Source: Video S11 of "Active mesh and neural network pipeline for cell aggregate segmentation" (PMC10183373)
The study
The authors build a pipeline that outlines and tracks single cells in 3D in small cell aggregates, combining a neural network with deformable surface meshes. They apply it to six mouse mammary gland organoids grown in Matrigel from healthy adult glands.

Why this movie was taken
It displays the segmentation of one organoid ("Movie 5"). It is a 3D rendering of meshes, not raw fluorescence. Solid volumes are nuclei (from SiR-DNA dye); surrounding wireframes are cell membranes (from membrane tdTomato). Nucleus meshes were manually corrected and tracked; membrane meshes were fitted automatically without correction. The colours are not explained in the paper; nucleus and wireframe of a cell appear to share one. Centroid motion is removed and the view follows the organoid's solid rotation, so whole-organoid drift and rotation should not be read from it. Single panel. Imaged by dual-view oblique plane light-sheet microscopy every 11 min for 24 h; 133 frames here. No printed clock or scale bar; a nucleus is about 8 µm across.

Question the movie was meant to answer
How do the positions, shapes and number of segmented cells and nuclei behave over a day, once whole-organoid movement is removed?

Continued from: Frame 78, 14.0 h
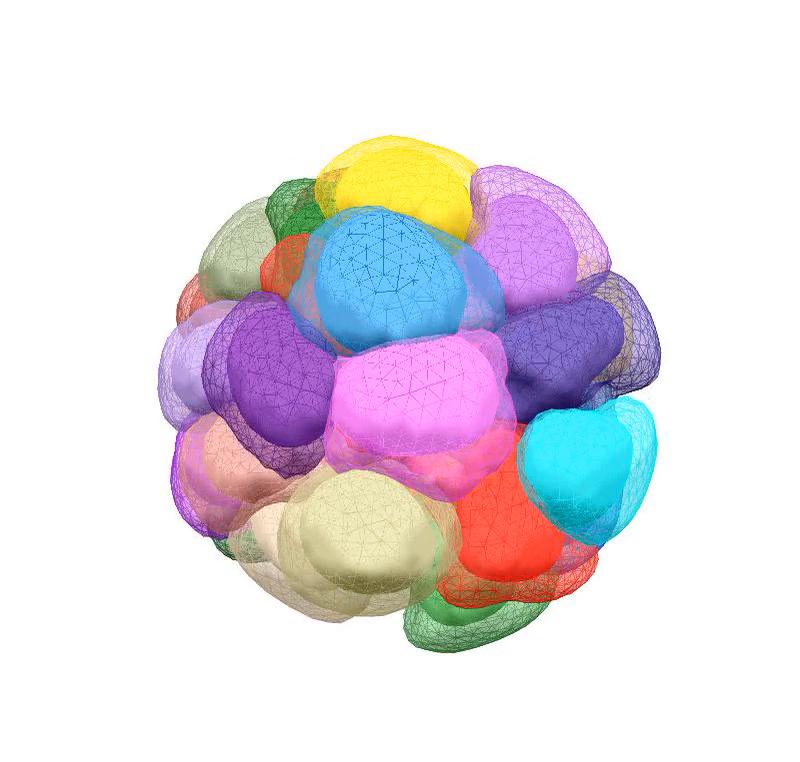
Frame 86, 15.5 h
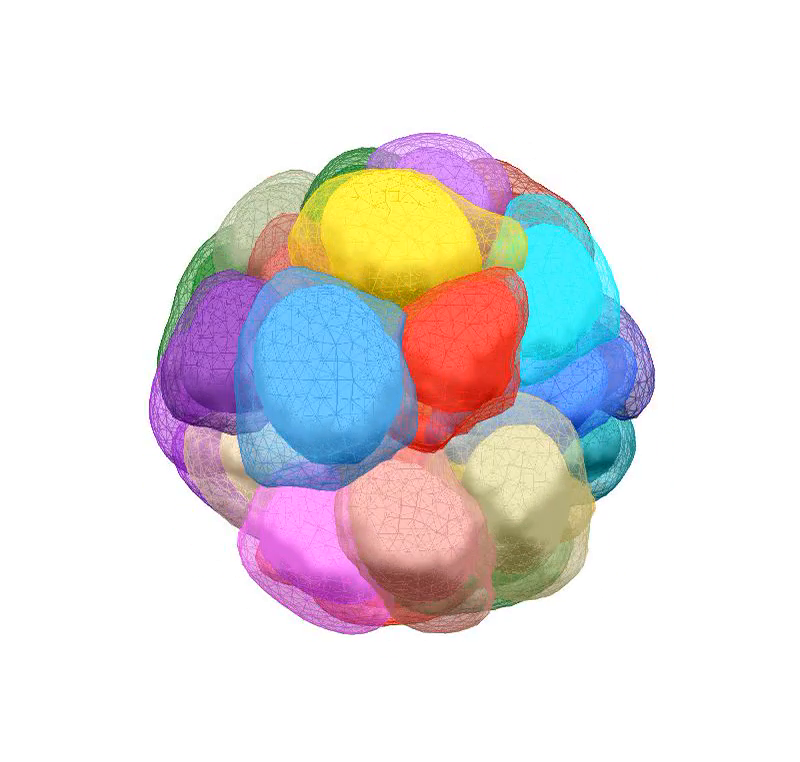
The central cell gives up its place, and its departure uncovers a cell that then takes a surface position. It slides toward the lower left flank by 14.5 h, revealing part of a nucleus that is broadly exposed by 14.7 h. The uncovered cell moves down between the departing cell and the bottom cell, separating them by 15.3 h. It may be the similarly labelled left-flank cell seen at 14.2 h, having passed underneath.

The lower-right cell is squeezed between two neighbours at 14.7 h. At 14.9 h its label shows both above and below the climbing right-flank cell, and by 15.1 h one cell fills that space, so it probably passed beneath, though a similarly labelled cell could have emerged. Its nucleus is a tall, narrow bar at 15.1 h, broader by 15.3 h and more compact by 15.5 h, consistent with squeezing and release.

Right-side cells rise as central and lower-left ones descend, so leftover rotation may contribute. It cannot explain the uncovering or new contacts; junction remodelling with crawling probably does. I see no division.

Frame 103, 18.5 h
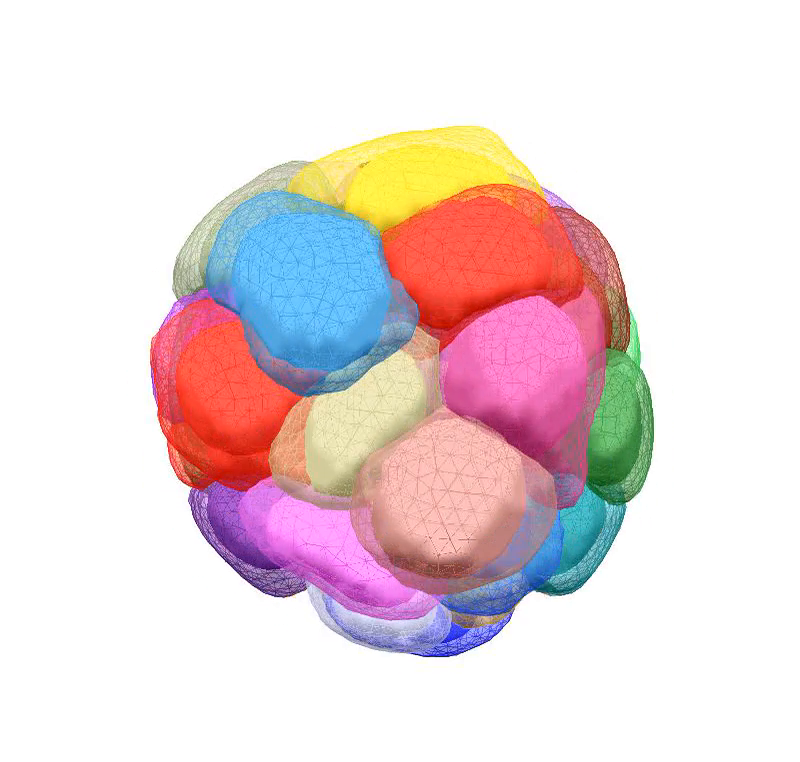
A cell from the lower-right flank invades the centre, then gets squeezed out of it. By 16.0 h it has climbed over the bottom cell, whose nucleus flattens beneath it. The nucleus of the neighbour above narrows to an upright bar, then broadens by 16.5 h. The invader's own nucleus becomes a long, bent bar at 16.5–17.1 h as it slides left between these two, and rounds by 17.5 h, consistent with confinement and release.

Its departure lets the bottom cell re-expand and meet the upper cell by about 17.5–18.0 h. A right-flank cell then wedges between them, and by 18.5 h it lies close to the invader across the former contact, another T1-like exchange.

From 16.5 to 17.5 h the top cells shift right, right-side cells descend, bottom cells move left and left-side cells rise, so leftover rotation probably contributes. It cannot explain the overlap, release or wedging, which favour crawling with junction remodelling. I see no division.

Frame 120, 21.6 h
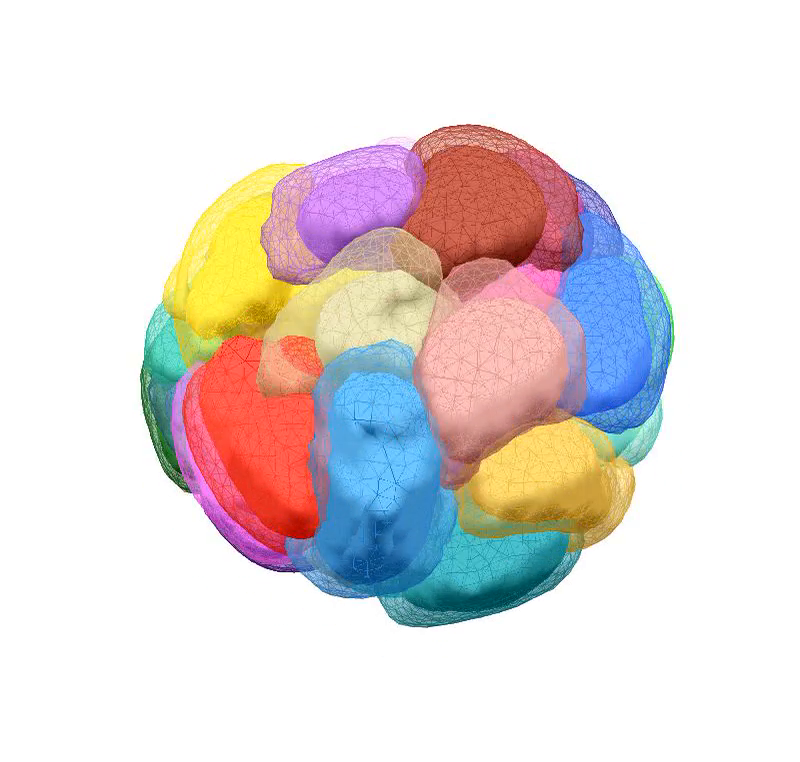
A cell from the upper left squeezes through to the lower centre and overruns the former bottom cell. At 19.1 h its nucleus is a narrow, slanted bar between its left neighbour and the central cell. By 19.6 h it has advanced about a nuclear length and broadened, and the nearly hidden bottom cell is out of sight at 20.0 h. The covering is again temporary: by 20.5 h the bottom cell re-emerges on the right, then climbs to meet the central cell by 21.6 h.

The invader's nucleus flattens sideways beneath the central cell at 20.5 h, rounds by 21.1 h and becomes an upright bar between flanking cells by 21.6 h, so one nucleus deforms repeatedly as its confinement changes.

At 20.7–20.9 h a small DNA-stained body inside its own small membrane mesh lies over the central nucleus, changes label and place between intervals, and is gone by 21.1 h. It could be a nuclear fragment passing over the surface or a mesh error; its brevity favours the latter.

After 20.0 h right-flank cells rise together while left-side cells descend, so leftover rotation probably contributes. The earlier passage and covering favour crawling with junction remodelling. Similarly labelled upper-left nuclei merge visually at 20.0 h, probably overlapping; I see no division.

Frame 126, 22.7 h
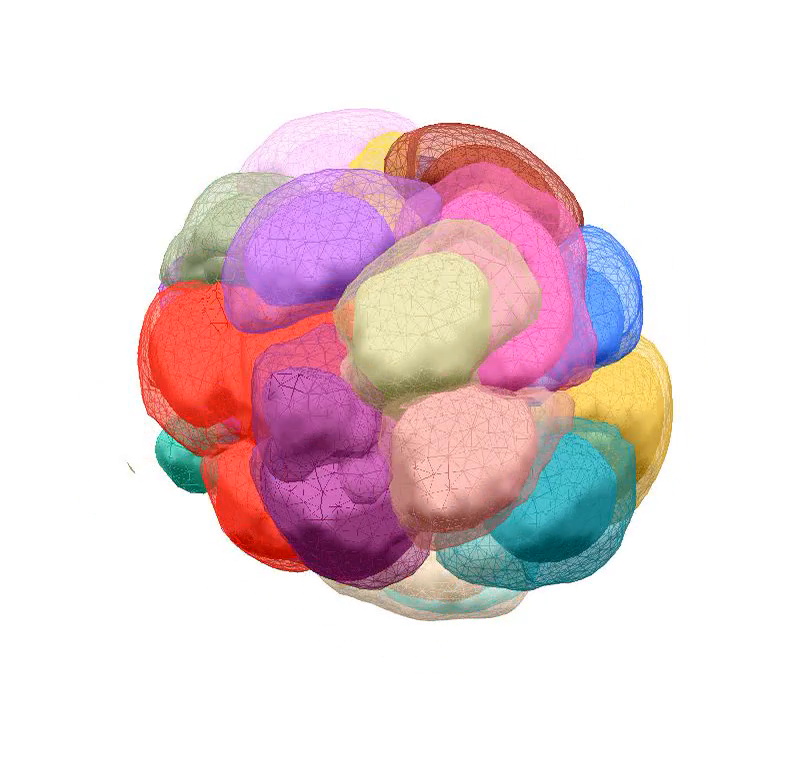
The invader at the lower centre spreads over its neighbours, then its nucleus becomes lobed. The nuclear bar, already pitted at 21.6 h, folds, then broadens to roughly two nuclear widths by 22.2 h. A waist appears by 22.5 h, and by 22.7 h two main lobes and a small bud remain joined. A second view of the same organoid shows this nucleus bulging outward with little membrane mesh over it at 22.2–22.5 h. Unlike the earlier one-for-two replacements, it yields no separate daughters, and I see no compact mitotic plate. Severe flattening, a multilobed nucleus, or two overlapping nuclei merged in one mesh are alternatives. Its label changes twice while its position and outline persist, so labels here do not establish identity.

The neighbour on its right is squeezed to a strip at 22.2 h, then rounds and moves down to meet the lower-right cell. Right-side cells rise, partly perhaps by leftover rotation; release from crowding and junction remodelling probably drive the descent.

Outside the cluster, a DNA-stained body without a membrane mesh appears at 22.0 h, fragments by 22.5 h and nearly vanishes by 22.7 h. It may be a dying cell's nucleus, but no extrusion is visible.

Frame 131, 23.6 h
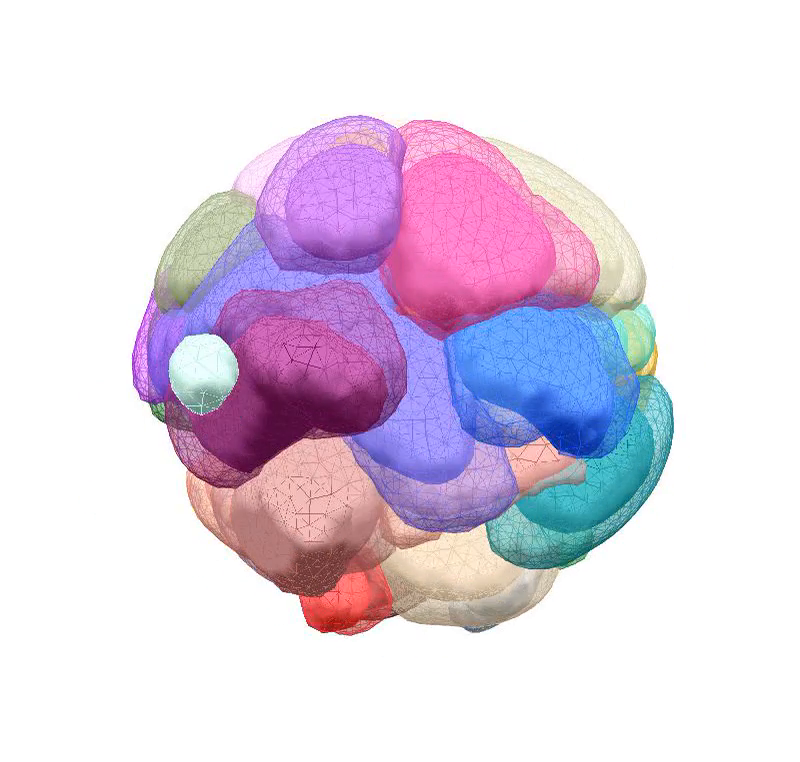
The lobed nuclear body resolves into separate bodies, which makes overlapping nuclei in one mesh likelier than a mitosis. It still carries lobes and a bud at 23.3 h; by 23.5 h a bent nucleus lies above a rounder one, and a compact DNA-stained body with no membrane mesh sits beside the upper nucleus. That body, roughly half a nucleus wide, becomes rounder by 23.6 h. It could be a condensed dying nucleus or fragment, previously merged with the lobes. Division cannot be excluded, but I see no plate or matched daughters.

Elsewhere, the central cell slides down over its lower neighbour by 23.5 h while the right-flank cell moves inward, continuing the exchange. Its nucleus, hollowed toward the central cell at 23.5 h, fills out by 23.6 h, and the upper cell's crescent nucleus rounds as the central one leaves, again fitting reversible indentation. The central cell's label then gives way to one reaching from the left flank; merging or relabelling explains this better than crawling within 11 min.

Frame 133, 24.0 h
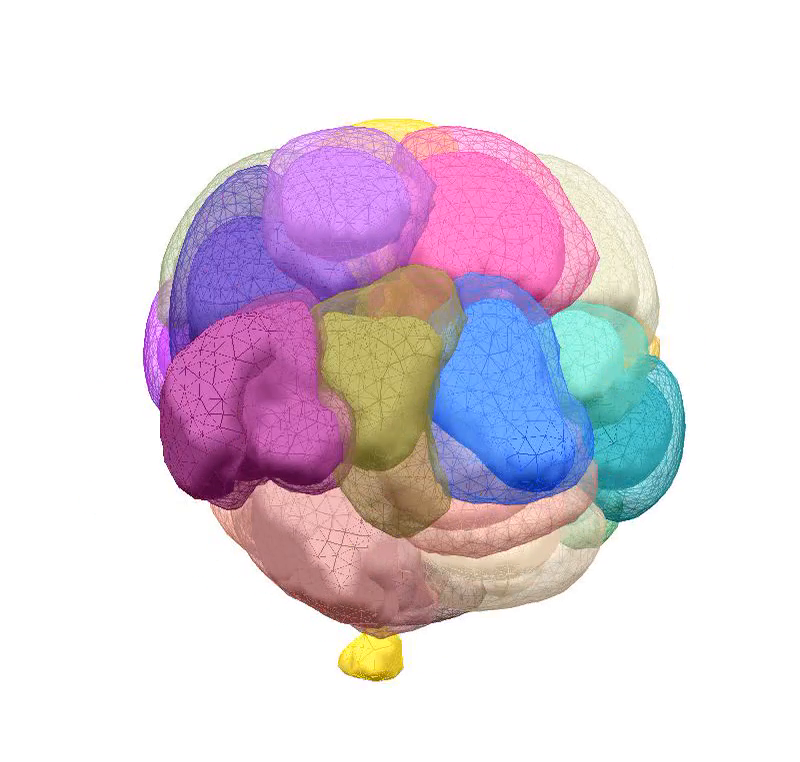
The last minutes explain the previous label change: the central cell and a left-flank cell have separate membranes and nuclei again by 23.8 h, so the single label spanning both was most likely a merge.

The compact body beside the lobed nucleus enlarges at 23.8 h, then its place is taken by one lobe of a deeply grooved nucleus at 24.0 h. This weakens my dying-fragment reading and favours one lobed nucleus, or two touching nuclei, alternately split and joined by segmentation; the grooved volume still proves no division.

The right-flank nucleus turns from broad to upright beside the central one, whose top widens, as if the two are adjusting to lateral crowding. A further cell comes into view on the right, perhaps through leftover rotation.

A small DNA-stained body without a membrane mesh now lies just below the cluster, possibly a dying nucleus, but no extrusion is visible. After a day the organoid remains compact despite repeated neighbour exchange. A few cells were replaced by two in one interval, but no condensed mitotic nucleus was ever seen, so division is probable rather than shown.

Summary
The organoid behaves as a cohesive but fluid epithelium: its cells stay together while changing partners, probably by junction remodelling under actomyosin tension and by crawling over one another. Exchange starts within the first hour. A four-cell meeting at 6.7 h resolves into new contacts by 7.1 h, much like a T1 transition. Cells also cover and uncover neighbours, as at 5.1–6.0 h and 19.6–21.6 h, mostly reversibly. Some moves are abrupt: at 7.5–7.6 h a cell advances most of a nuclear diameter in one interval. In other mammary organoids, cells in the organoid body protrude equally in all directions (PMC10112963), which would suit such undirected exchange.

Nuclei bend, taper and hollow against neighbours, then recover, so confinement rather than fixed shape probably sets their form. No single rotation accounts for the motion from one interval to the next, whereas it explains about half of it in another organoid before its rotation is removed. Local exchange therefore dominates, although a slow common drift shows at 16.5–17.5 h and after 20 h.

Between 0 and 24 h the cluster enlarges while remaining compact. One cell is replaced by two, within one interval, at about 0.4, 1.1 and 9.3 h; division is probable, though no condensed nucleus is seen. From 22 h a lobed nucleus and DNA-stained bodies without membrane meshes appear, but death is not established.

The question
The movie answers partly. Positions and shapes are the clearest: neighbours change throughout the day (0.2–1.1, 6.7–7.1, 18.0–18.5 h), and nuclei deform and recover, often within one to two hours (6.5–7.8, 12.5–14.0 h). Exact cell shapes are less certain because membrane meshes were uncorrected; one label merged two cells at 23.6 h and separated by 23.8 h.

Number is only hinted at. One-for-two replacements suggest it rises, but roughly similar numbers of cells face the viewer at 0.0 and 24.0 h, and hidden cells, relabelling and doubtful bodies prevent a census. Cells also pass in and out of view, so long tracks of one cell are unreliable here.

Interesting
1. The organoid grows about a fifth wider between 0.0 and 24.0 h, and a second view of it widens similarly. Nuclei facing the viewer also look about a fifth to a quarter wider by 17–19 h, so cell and nuclear growth, or a change in display scale, must be weighed alongside division and fluid accumulation. Moderate confidence in the widening, low in its cause. Test: measure calibrated total, cell and nuclear volumes, count all nuclei, and inhibit proliferation.

2. At 9.1–9.3 h a nucleus lengthens and two smaller cells then lie near the ends of its axis. If this and the replacements at 0.4 and 1.1 h are divisions, cells are added without breaking cohesion while neighbours keep exchanging. Moderate confidence. Test: look for condensed chromatin in the raw SiR-DNA images and for conserved summed nuclear volume, then block mitosis and see whether exchange persists.

3. Nuclei hollow against passing neighbours and refill when they leave (6.5–7.8, 12.5–14.0 h). Nuclear stiffness might limit how fast cells exchange places. Moderate confidence in reversible deformation, low in that role. Test: compare mesh volumes with raw SiR-DNA images, then deplete lamin A/C or inhibit myosin and measure exchange rate.

4. A nucleus becomes lobed at 22.2–22.7 h, separates into bodies, and is grooved again at 24.0 h, while DNA-stained bodies appear outside the cluster at 22.0 and 24.0 h. Nuclear damage, death or segmentation error could explain these. Low confidence. Test: inspect raw images, add caspase-3 and lamin reporters, and vary light dose.

